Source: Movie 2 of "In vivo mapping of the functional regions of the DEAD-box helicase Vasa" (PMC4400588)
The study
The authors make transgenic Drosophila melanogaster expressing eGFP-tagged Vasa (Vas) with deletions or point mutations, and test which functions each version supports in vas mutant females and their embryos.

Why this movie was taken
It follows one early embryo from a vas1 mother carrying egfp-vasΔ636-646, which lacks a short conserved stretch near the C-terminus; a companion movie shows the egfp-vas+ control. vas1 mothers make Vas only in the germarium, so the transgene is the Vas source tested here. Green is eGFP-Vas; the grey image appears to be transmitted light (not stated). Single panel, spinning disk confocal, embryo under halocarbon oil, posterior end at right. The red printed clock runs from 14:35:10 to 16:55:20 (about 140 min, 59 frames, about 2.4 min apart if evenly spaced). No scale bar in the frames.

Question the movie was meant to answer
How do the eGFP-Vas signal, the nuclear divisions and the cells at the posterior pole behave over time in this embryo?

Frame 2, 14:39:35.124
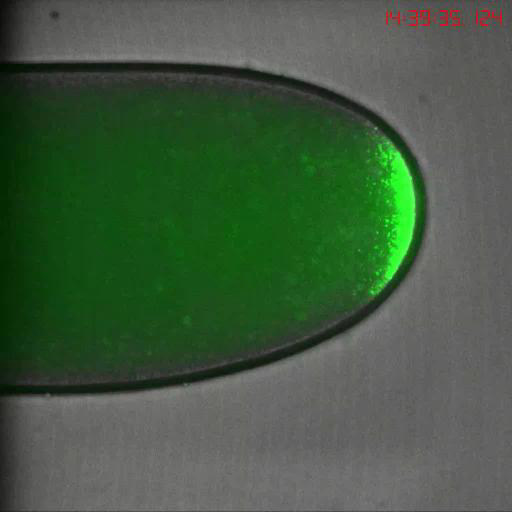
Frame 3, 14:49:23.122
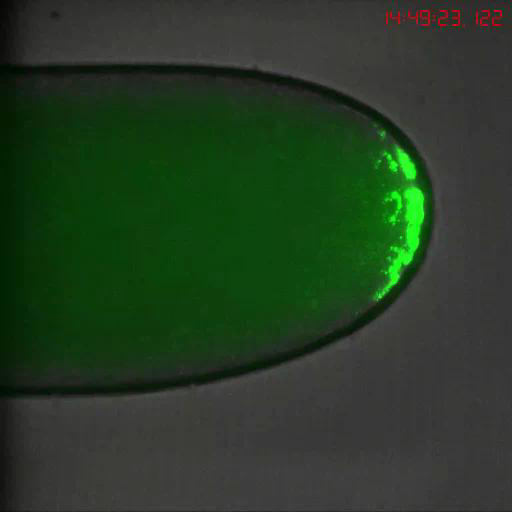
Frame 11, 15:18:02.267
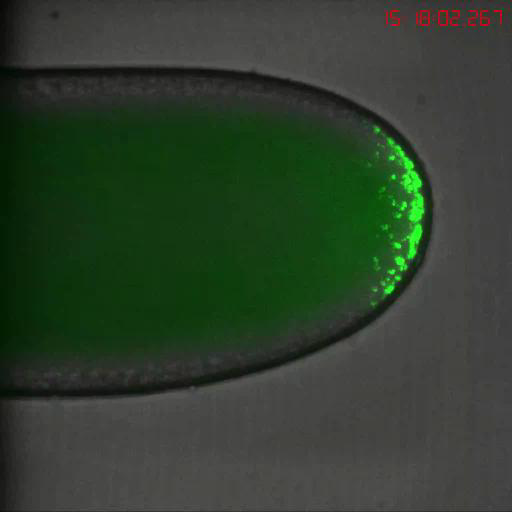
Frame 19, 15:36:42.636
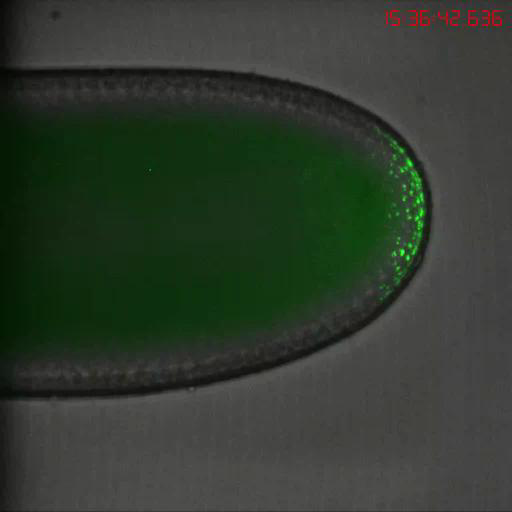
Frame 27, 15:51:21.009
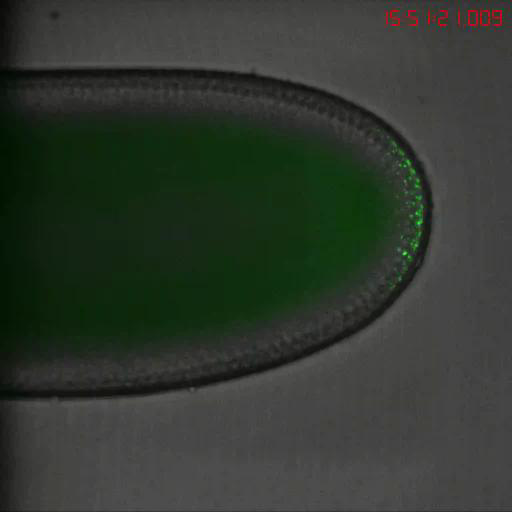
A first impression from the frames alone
Bright germ plasm drops in steps at the flattenings, not only as a smooth fade. Seen: heavy clumps at frame 12 become a thin beaded layer at frame 14 and never re-form. Granules then change little through frames 19-22 and are clearly dimmer and smaller at frame 24, the next flattening. Inference: mitosis may actively break up or dissolve uncaptured germ granules, for example when cyclin-dependent kinase activity peaks or when spindles and asters pull clumps apart. Photobleaching alone should not favour mitosis. Saturation hides gradual loss, and a focus or display change could produce a step.

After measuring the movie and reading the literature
Germ plasm signal drops when its layer flattens
In one fly embryo that fails to form germ cells, the glowing germ-plasm layer loses signal unevenly, and 4 of its 9 sharp drops occur as the layer flattens, but the other 5 do not, so this single movie does not show that nuclear division dissolves the granules.

This is one embryo, and the deciding tests (volume imaging, chromatin marker, light-dose control, arrest) cannot be run. The test that could be run went against a mitosis-only step: 5 of 9 sharp signal drops occur without flattening.

In this embryo the germ plasm is not enclosed in germ cells, and its eGFP-Vas signal disappears before gastrulation. The first reader saw it vanish in steps as the layer flattened, and proposed that mitosis breaks up uncaptured granules.

The uneven loss is real. Pole signal falls 31% from frame 12 to 13 and then stays nearly level to 18; it falls 48% from 22 to 24. An overlooked 32% drop at 8 to 9 is half reversed in the next frame. Across 30 transitions, 4 of 6 flattenings carry a sharp drop, and signal follows median depth (Spearman 0.64, p 0.0001); a second depth measure gives a weaker link (0.39). Both come from the same pixels, so this is association only.

It is not exclusive. Losses at 18 to 19 and 25 to 27 are faster per minute than that at 12 to 13 and come without clear flattening, the later ones with nuclei visible after the last division. The control, whose Vas is held in pole cells, has sharp drops as often and larger, with more rebounds, and no significant link between width and signal. Frames 19-22, taken by the reader as little changing, run into division as nuclei fade.

I favour layer geometry and subdivision in a displayed section, over gradual bleaching or Vas turnover, sharpened by saturation and threshold: a uniform 24% dimming would give the whole 12-13 drop. Against this, no gross refocus is visible, shared yolk dimming accounts for about a third of that drop, the drops persist at four thresholds, 22-24 is neither saturated nor irregularly timed, and two drops do not recover. The cause is therefore untested. Yolk beside the pole does not brighten, which gives no support to release of Vas.

The source paper already reports division into more foci with synchronous mitosis and later loss; Fig. 7B shows it, and Figs 6 and S4 give pole cell counts. It does not report uneven timing, the only new part here. Astral partition of fly germ plasm and mitotic P-granule disassembly in worm pptr-1 mutants are known.

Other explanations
1) Active mitotic dissolution of uncaptured granules (reader's idea): about 10%. For: two non-recovering drops near divisions (12>13, 22>24), plateau between. Against: 5 of 9 sharp drops without flattening, several with cortical nuclei visible after the last division; yolk beside the pole does not brighten (57.6>53.3; 42.7>39.0), though dilution or fast degradation would hide release.
2) Mechanical partition by asters into smaller, dimmer foci without destruction: about 50% as a contributor, included in the preferred reading. For: granules look smaller and more dispersed; astral transport known; authors propose division into more foci. Against: no aster marker; my foci counts were too noisy to show doubling.
3) Smooth bleaching alone: under 10%. Plateaus and rebounds do not fit. As a long-term contributor it is plausible: mid-yolk 64>8, and control granules fade to nothing.
4) Gross refocus or display change: about 10% at 12>13, under 5% at 22>24.
5) Vas turnover not tied to mitosis: about 25% as a contributor; inseparable from bleaching here.

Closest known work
Nearest: PMC4400588 (source, opened, passages and figures): same embryo, division into more foci and later loss. Left as new: only the uneven timing of the loss and its association with flattening, in one embryo.
PMC9812407 (opened, passages): centrosomes release germ plasm, astral microtubules move it, and it disperses into soma when capture fails; no stepwise loss in the passages read. PMC12352277 (opened, passages): summarises the same centrosome/aster work (Lerit and Gavis 2011, not opened) and unequal partition in gcl and casp mutants. PMC6986870 (opened, passages): oskar founder granules shrink during pole cell formation while germ granule sizes do not; different granule, wild type. PMC4296509 (opened, passages): in C. elegans pptr-1 mutants all P granules disassemble by or during mitosis, MBK-2 promoting disassembly; nearest to the proposed mechanism, different animal. PMC6191285 (opened, passages): fly germ granules exchange components and are partly liquid; no mitosis-timed dissolution seen in the passages read.

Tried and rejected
Repeated or spliced frames: no duplicate images, only repeated clock digits. Gross drift or refocus: outline and grey steady through 12-14. Release into yolk: none seen. Threshold artefact as sole cause: the drops keep their sign at four thresholds, though smaller at the lowest. Uniform dimming equal to the yolk's: too small. Depth from checks used failed outlines and was discarded; a check row widths were contaminated by yolk. My earlier statement that signal and thickness are only weakly related was based on p90 alone; median depth gives a stronger link, and both are reported. Granule counts were too noisy. Drop counts differ slightly between boxes and ranges (8 in a check's listing, 9 in a check, which adds 29>30).

